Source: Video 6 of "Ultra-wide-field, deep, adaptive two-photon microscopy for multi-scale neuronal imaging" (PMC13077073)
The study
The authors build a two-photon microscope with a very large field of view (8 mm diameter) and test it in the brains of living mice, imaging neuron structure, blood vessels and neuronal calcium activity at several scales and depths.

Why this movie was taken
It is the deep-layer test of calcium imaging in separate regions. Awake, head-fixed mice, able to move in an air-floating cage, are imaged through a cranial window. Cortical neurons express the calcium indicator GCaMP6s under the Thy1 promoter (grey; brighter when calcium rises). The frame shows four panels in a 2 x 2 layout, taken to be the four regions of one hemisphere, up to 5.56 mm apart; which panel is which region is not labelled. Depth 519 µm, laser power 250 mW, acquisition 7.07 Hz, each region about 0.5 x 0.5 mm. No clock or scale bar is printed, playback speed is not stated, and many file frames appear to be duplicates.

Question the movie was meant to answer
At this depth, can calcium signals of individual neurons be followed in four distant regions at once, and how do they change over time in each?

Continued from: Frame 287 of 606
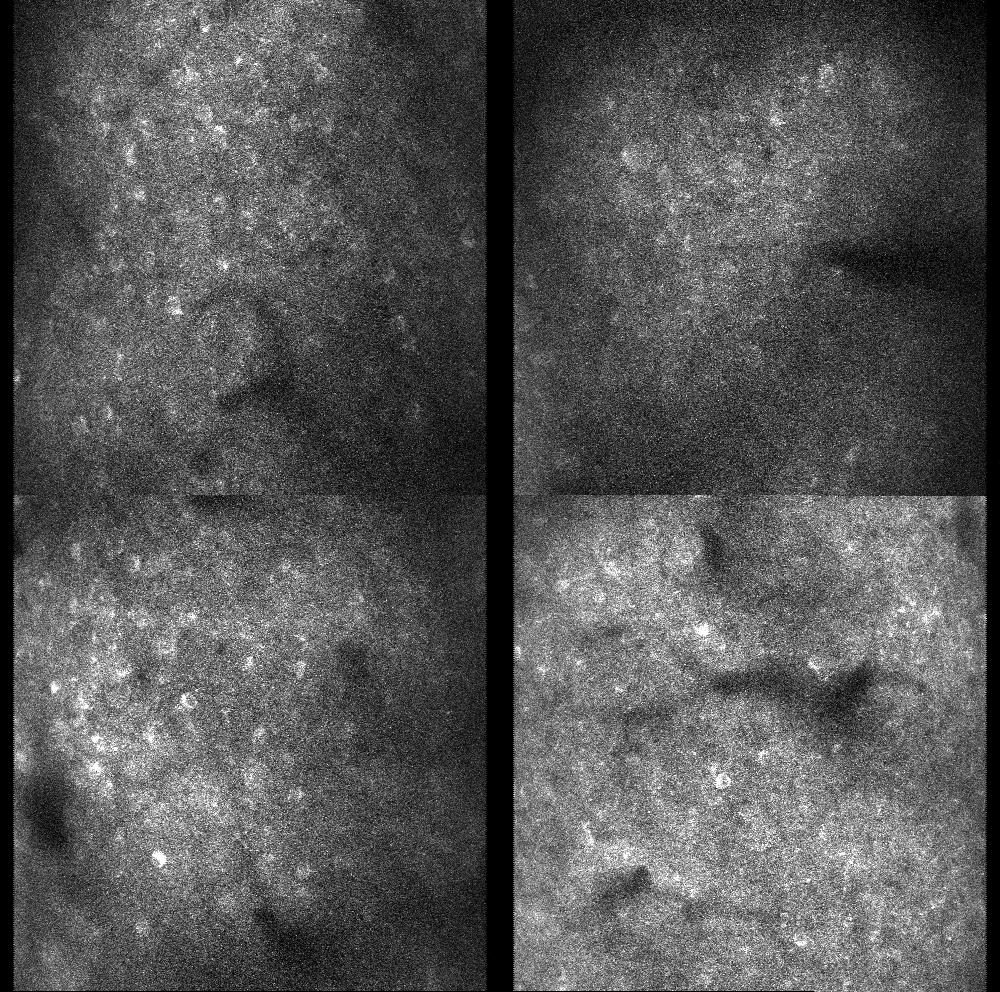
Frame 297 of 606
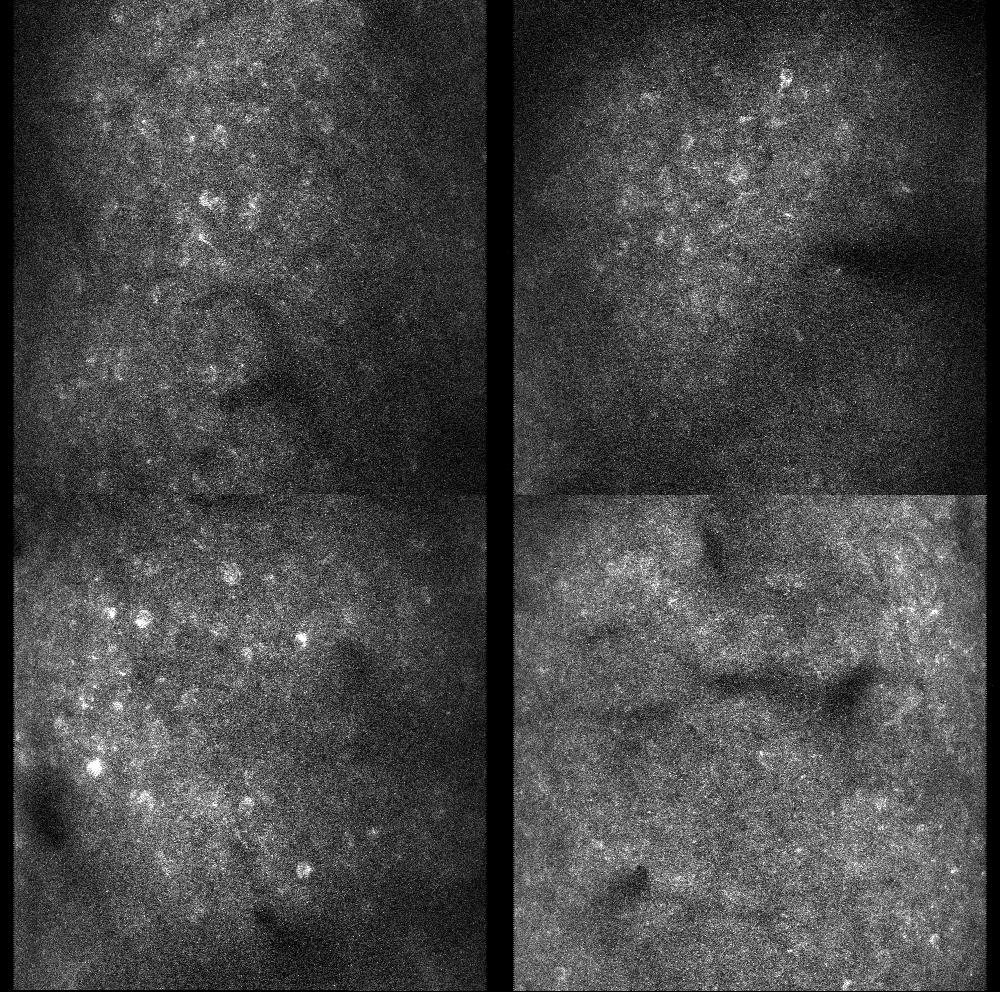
The shared neuropil rise peaks and ebbs, and a burst of somata follows. Upper-right, lower-left and lower-right lose most of the rise first, while upper-left neuropil and its many bright somata last slightly longer. That small stagger makes a pure gain change less likely. The wave probably ended as dendritic and axonal input waned and calcium was cleared.

At frame 295 upper-right and lower-left neurons brighten together, several as clear rings, while the lower-right stays quiet except for a few somata near its right edge. The same partners, and right-edge cells with them, have appeared in earlier bursts. A recurring drive shared by the two regions is possible. So is a small axial shift, because the end of the neuropil wave and the appearance of this cell set come together in every region, as in earlier switches.

By now most of the upper-right group has faded, leaving few prominent somata. Lower-left activity has narrowed to a scattered set of strongly bright neurons, and a small upper-left group lights up against dimmer neuropil. Local firing can thus outlast or follow the broad wave. The main vessels hold position, which does not exclude a focus change.

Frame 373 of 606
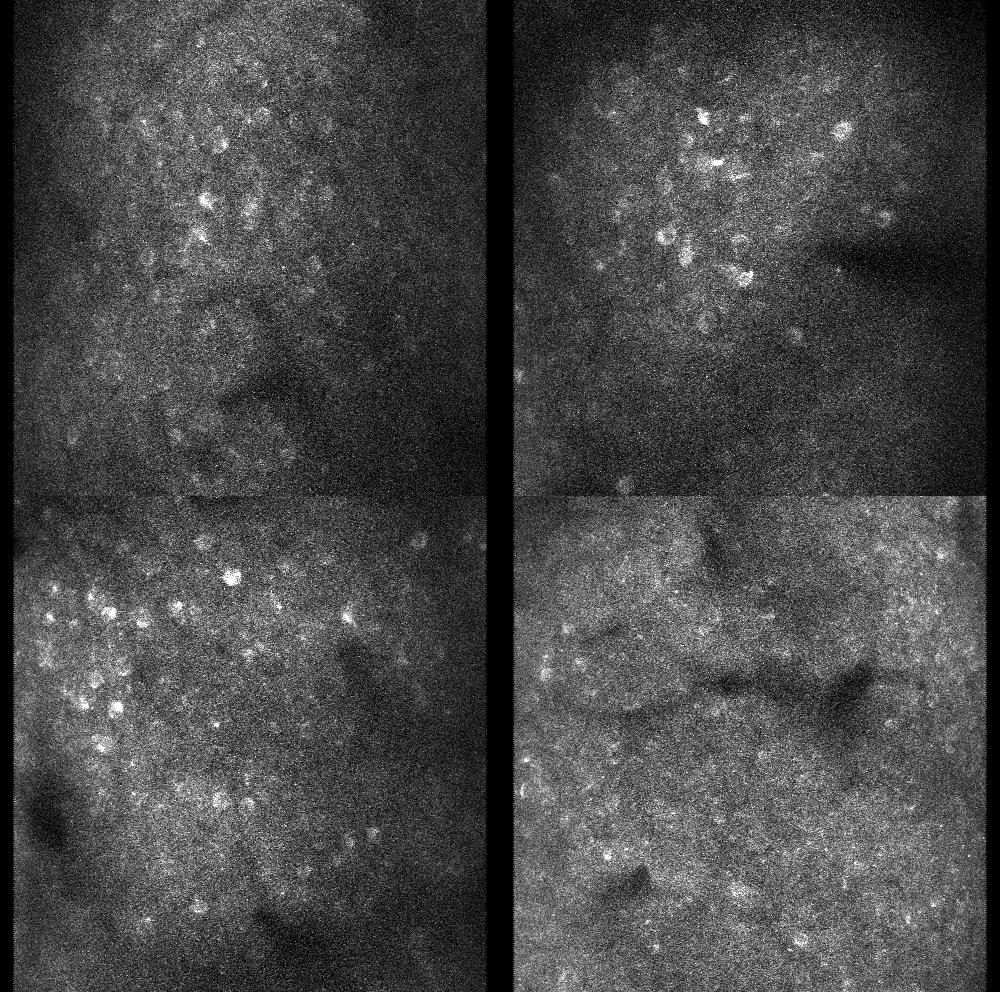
The upper-right neurons come and go as a group: they brighten, fall almost silent, return largely in place, vanish and return again, now with clear dark nuclei. Lower-left cells brighten with each return. A recurring shared input could recruit both populations, with calcium clearance in between.

The lower-right neurons are not simply opposed. Scattered cells in their lower half brighten during the return near frame 349, and cells toward the right edge are bright near 369 as the upper-right group builds again. Several upper-left somata brighten and fade too.

Shared drive must be held loosely. Lower-left and upper-left vessel shadows differ subtly between the start and now, and the dominant change in cell pattern occurs in step in all four regions, so a recurring shift of the focal plane probably makes many of these cells appear together. Firing still contributes: one upper lower-left soma goes from a dim ring to intensely bright in place, much brighter than it was at frame 121 when the same group was in view, while the lower-left's brightest cell disappears.

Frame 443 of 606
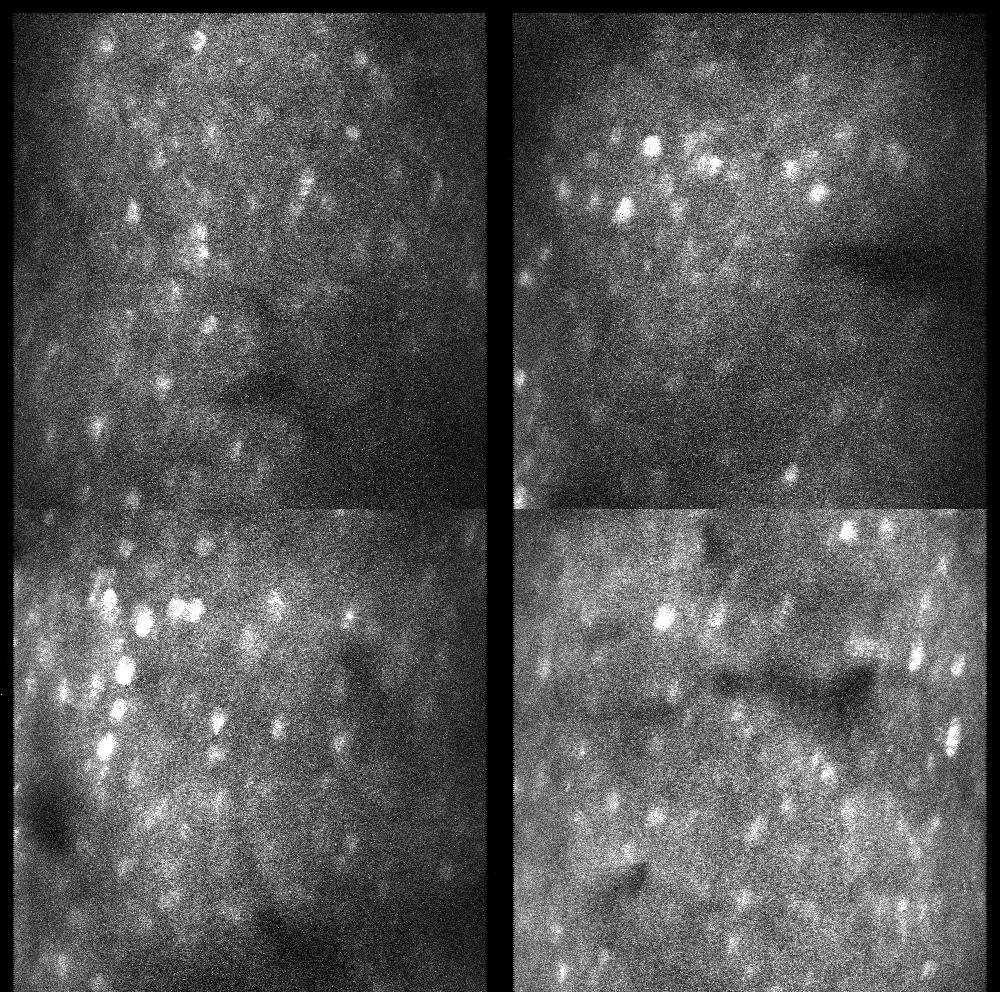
The interval holds the broadest event so far, and then the brain probably moves. As lower-right neuropil peaks near frame 397, the upper-right and lower-left groups are quiet. From about 409 to 417 somata brighten in all four regions: upper-right and lower-left peak near 413, upper-left and lower-right about one step later, with intense cells along the lower-right's right edge. Widespread recruitment is likely, perhaps by arousal or movement. The spread to every region argues against a selective upper-right and lower-left pairing. A depth change could add cells, since one bright soma now interrupts the branching vessel's shadow. The groups then thin to fewer bright cells.

At the end almost every soma becomes a filled, often stretched blob without a dark nucleus, and neurons not prominent just before appear everywhere. Calcium rising inside a neuron does not stretch its outline; a depth shift plus motion blur fits better, most likely because the mouse moved, though arousal could also raise firing. The panel edges shift together by about 12 micrometres, roughly a soma's width, while the vessel shadows stay put. The images have therefore been aligned after recording, so fixed vessels are weak evidence of stillness.

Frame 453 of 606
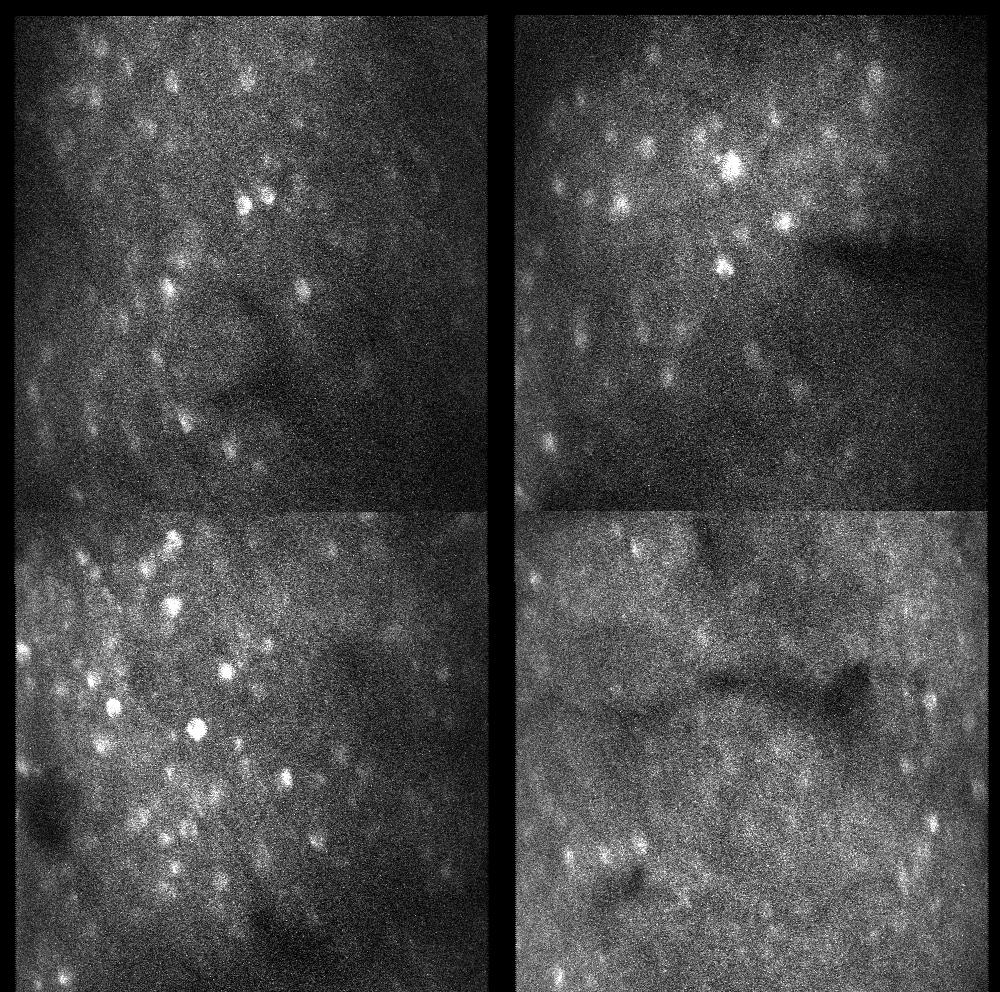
The brain is probably still moving throughout this interval and shows a different depth, so replacement of cells cannot be read as firing alone. Lower-left somata first smear into parallel streaks, then a different, rounder set appears in all regions as the panel edges shift back. The edges jump again by about 12 micrometres between frames 449 and 453, and the streaking returns briefly across three regions. Some key cells stay in place: the upper-left touching pair and several bright lower-left somata are still there afterwards. Movement can thus blur neurons without replacing them.

Calcium changes remain hard to trust. A lower-right soma near the right edge is bright and then fades in place, as clearance after spikes would give, but it fades in the same step as the second jump. A large upper-right soma becomes the brightest of its region at the end while another bright one disappears, again with the edges displaced. Both could be spikes or a small depth change. Lower-right neuropil dims overall, perhaps as movement-related input wanes or because of the new depth. Lower-left neurons stay bright, but the motion makes this weak evidence about pairing between regions.

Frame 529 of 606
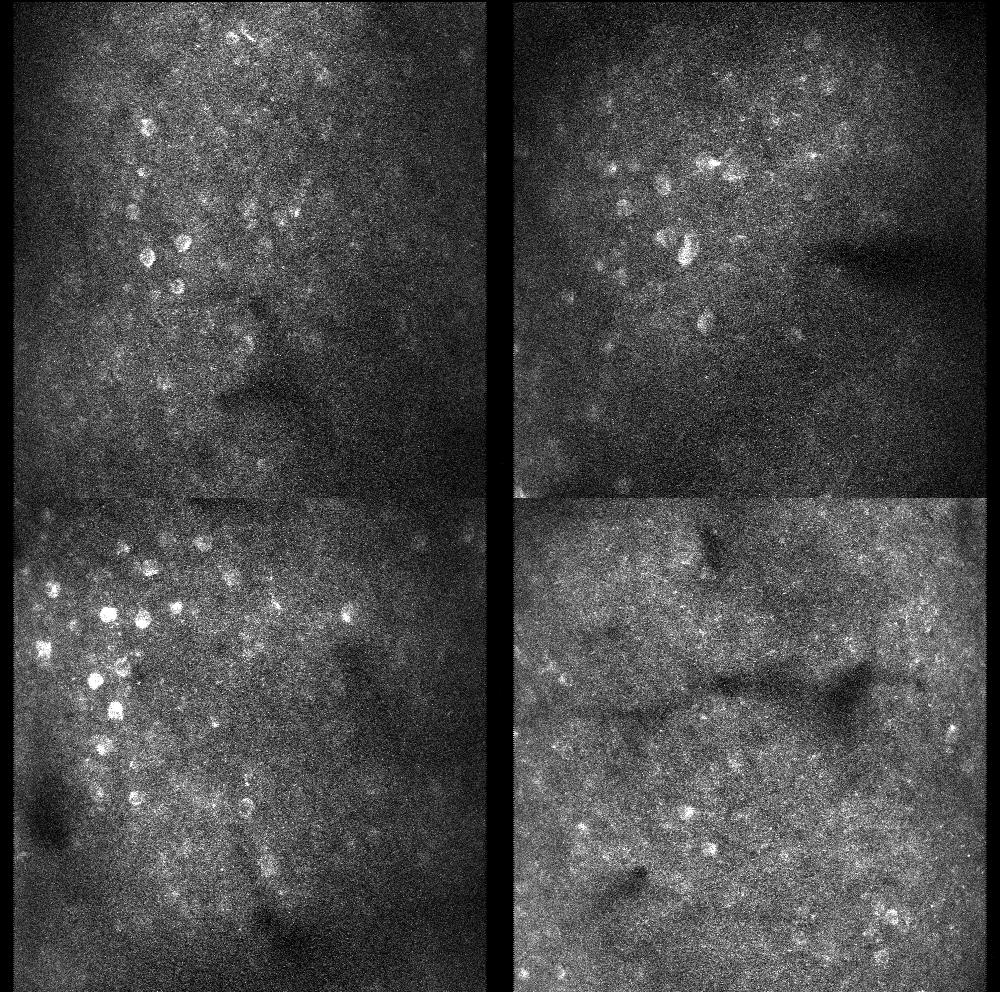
The brain gradually returns toward its original depth, so firing becomes easier to read. The panel edges recover most of the way within about ten frames and then creep back over the next fifty or so. Rounded blobs give way to rings with dark nuclei and the familiar lower-left foursome reappears, though the upper-right is nearly empty at first. The depth reached during the movement was therefore only temporary.

Upper-right and lower-left cells brighten together near frame 471, then activity is sparse and local: scattered lower-right neurons fire while the upper-right keeps only one or two bright somata, and small upper-left groups take turns as the lower-left weakens. The two groups return near 513.

At the end they brighten strongly together. Upper-right's elongated central soma, visible through most of the interval, brightens in place as others appear around it, and foursome members brighten in their old positions. Upper-left cells join too. Lower-right has a few active somata and its neuropil stays at its usual level. Spikes from a shared drive could do this, but steady edges do not exclude a return to one depth, which would also bring these cells back together.

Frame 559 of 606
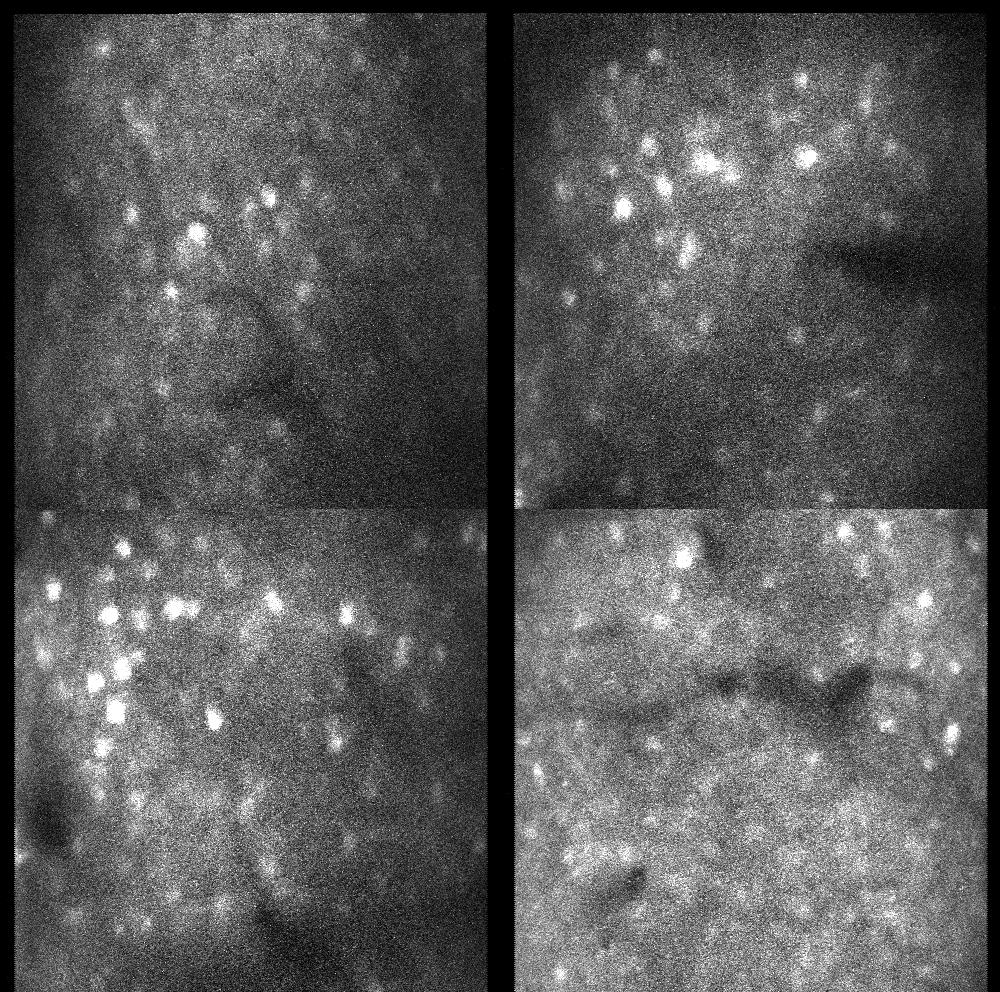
The upper-right and lower-left populations keep appearing and fading together, and then the brain probably moves again. Both fall almost silent while a few lower-right somata fire, then return together in their old places, with lower-right almost without active somata. After a partial fade they strengthen again, this time alongside scattered lower-right cells. The panel edges stay steady through these cycles, so large sideways movement is unlikely. Recurring shared drive with calcium clearance between bursts is one explanation. Repeated small changes of depth are another, since edges report sideways correction and say little about depth. The lower-right's silence is not a fixed rule.

By the end, somata in all four regions have become filled blobs and the edges have shifted by about a soma's width, as in the earlier movement. Yet several lower-left foursome members and upper-right's elongated soma keep their places, so at this moment the plane is still near the original one and those bright cells are not replacements from another depth. New lower-right and upper-left cells could be either. Neuropil brightens in all four regions, perhaps from movement-related arousal, though defocus or a gain change could contribute.

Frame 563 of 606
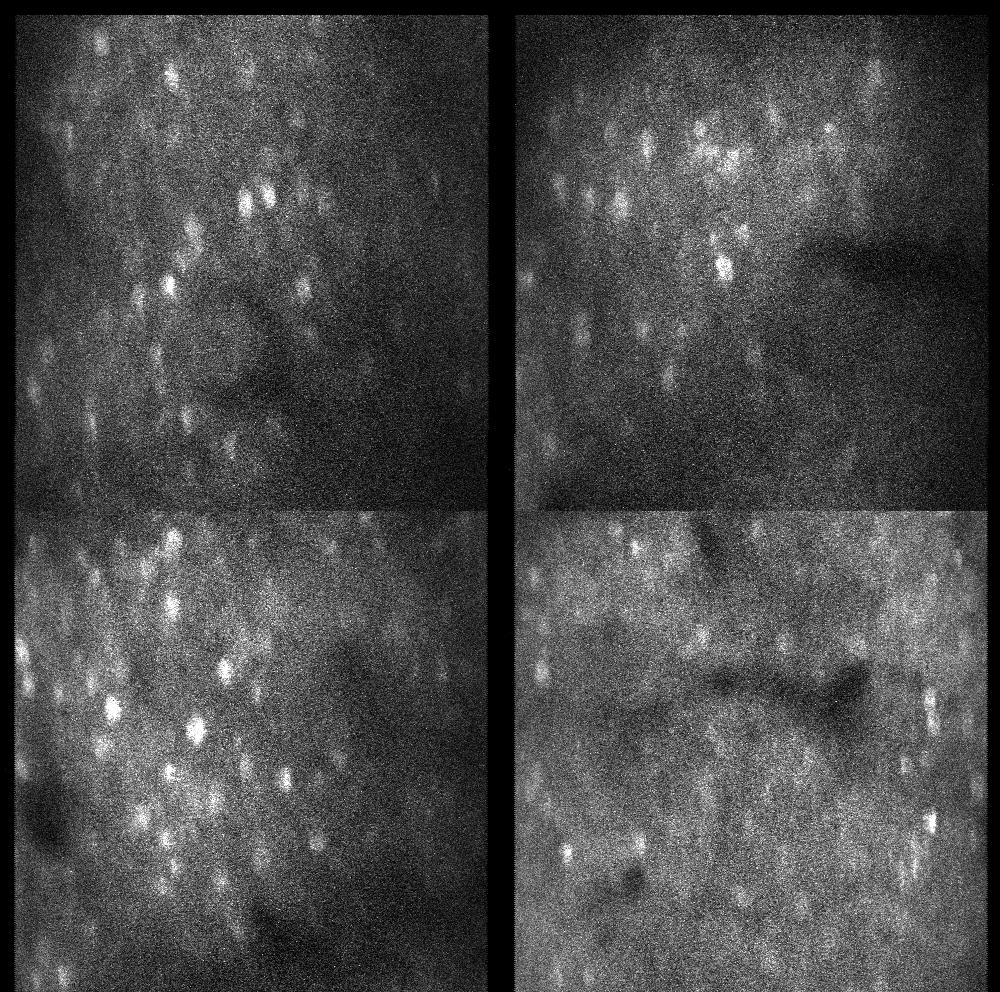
The cortex is still moving and reaches another depth, so most of the cell turnover here reflects which neurons are in focus, not which fire. In one step, somata in all regions stretch along the same axis and many bright neurons vanish, including upper-right's elongated soma and most of the lower-left foursome. The panel edges are displaced by a further 10 micrometres or so at frame 561 and then return nearly to where they were at the start of the interval, yet the old set of cells does not return. Edges mainly report the sideways correction, so they are a poor guide to depth.

The new set is a familiar one: the upper-left touching pair and several lower-left and upper-right somata match those seen during the first movement. The brain has therefore probably been displaced to much the same depth again, as a repeated posture or stride might do. The same new lower-left somata and two by the lower-right's small vessel stay in place to the end. Within this plane, two neighbouring upper-left somata and a few lower-left ones brighten, perhaps from spikes or recovered sharpness. Lower-right neuropil is dimmer than before the turnover; waning input or the depth change could explain it.

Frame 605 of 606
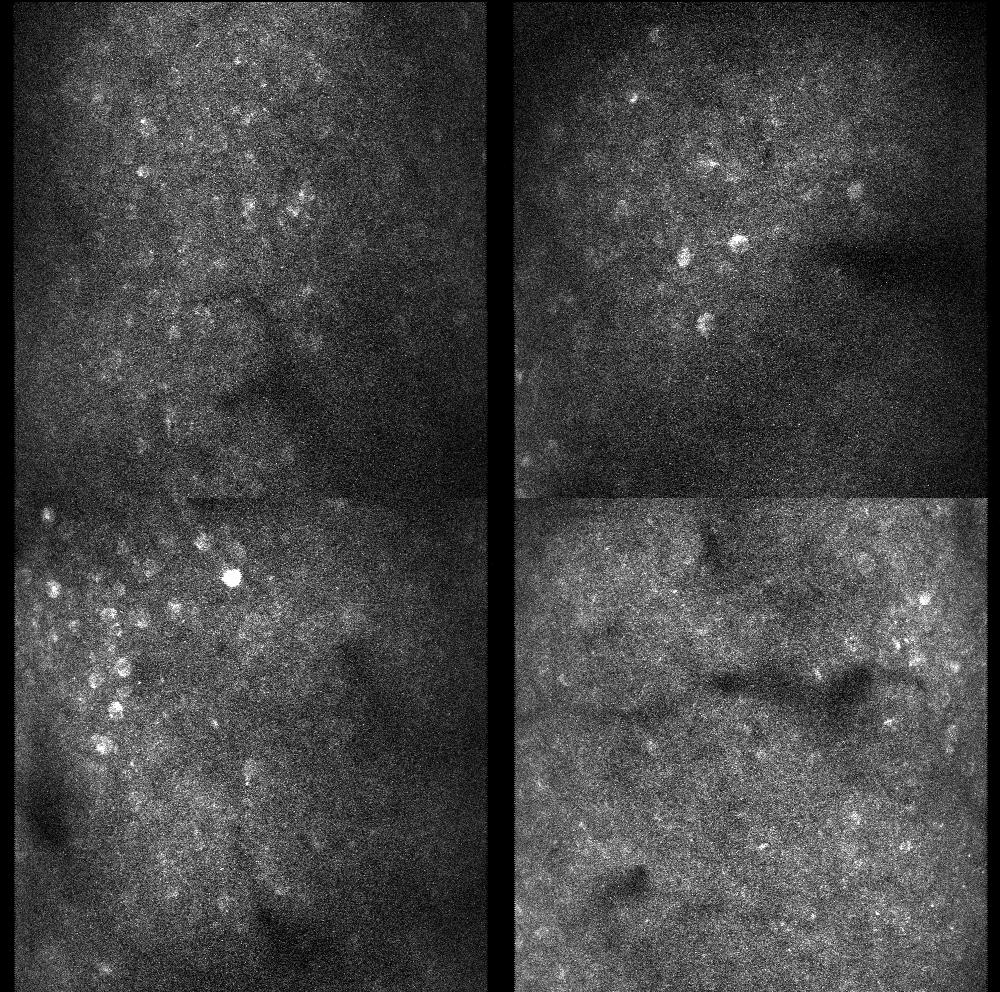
The brain moves once more and slowly recovers, and the upper-right and lower-left populations then repeat their paired appearance. Early on, outlines sharpen at the displaced depth while the brightest lower-left somata stay bright in place. A second excursion near frame 571 shifts the panel edges by about another soma's width and blurs the cells. Afterwards the edges creep back over roughly twenty frames, the displaced-depth cells dim, and the foursome's region regains its familiar look. This turnover is mostly the change of plane.

With outlines sharp and edges nearly steady, calcium is easier to read. Near 585 a small upper-left group and a tight upper-right group flare together with the lower-left, then fade. Upper-right falls almost silent as lower-left dims, then both return near 601 to 603 and are already fading at the end. An upper lower-left soma goes from faint ring to intensely bright in place in the last steps while its neighbours dim, so a spike burst is likely. Lower-right activity stays mainly near its right edge at the end.

Shared drive and a shared change of depth both remain possible for the paired bursts. Individual neurons are followed best between movements, and depth changes interrupt the record.

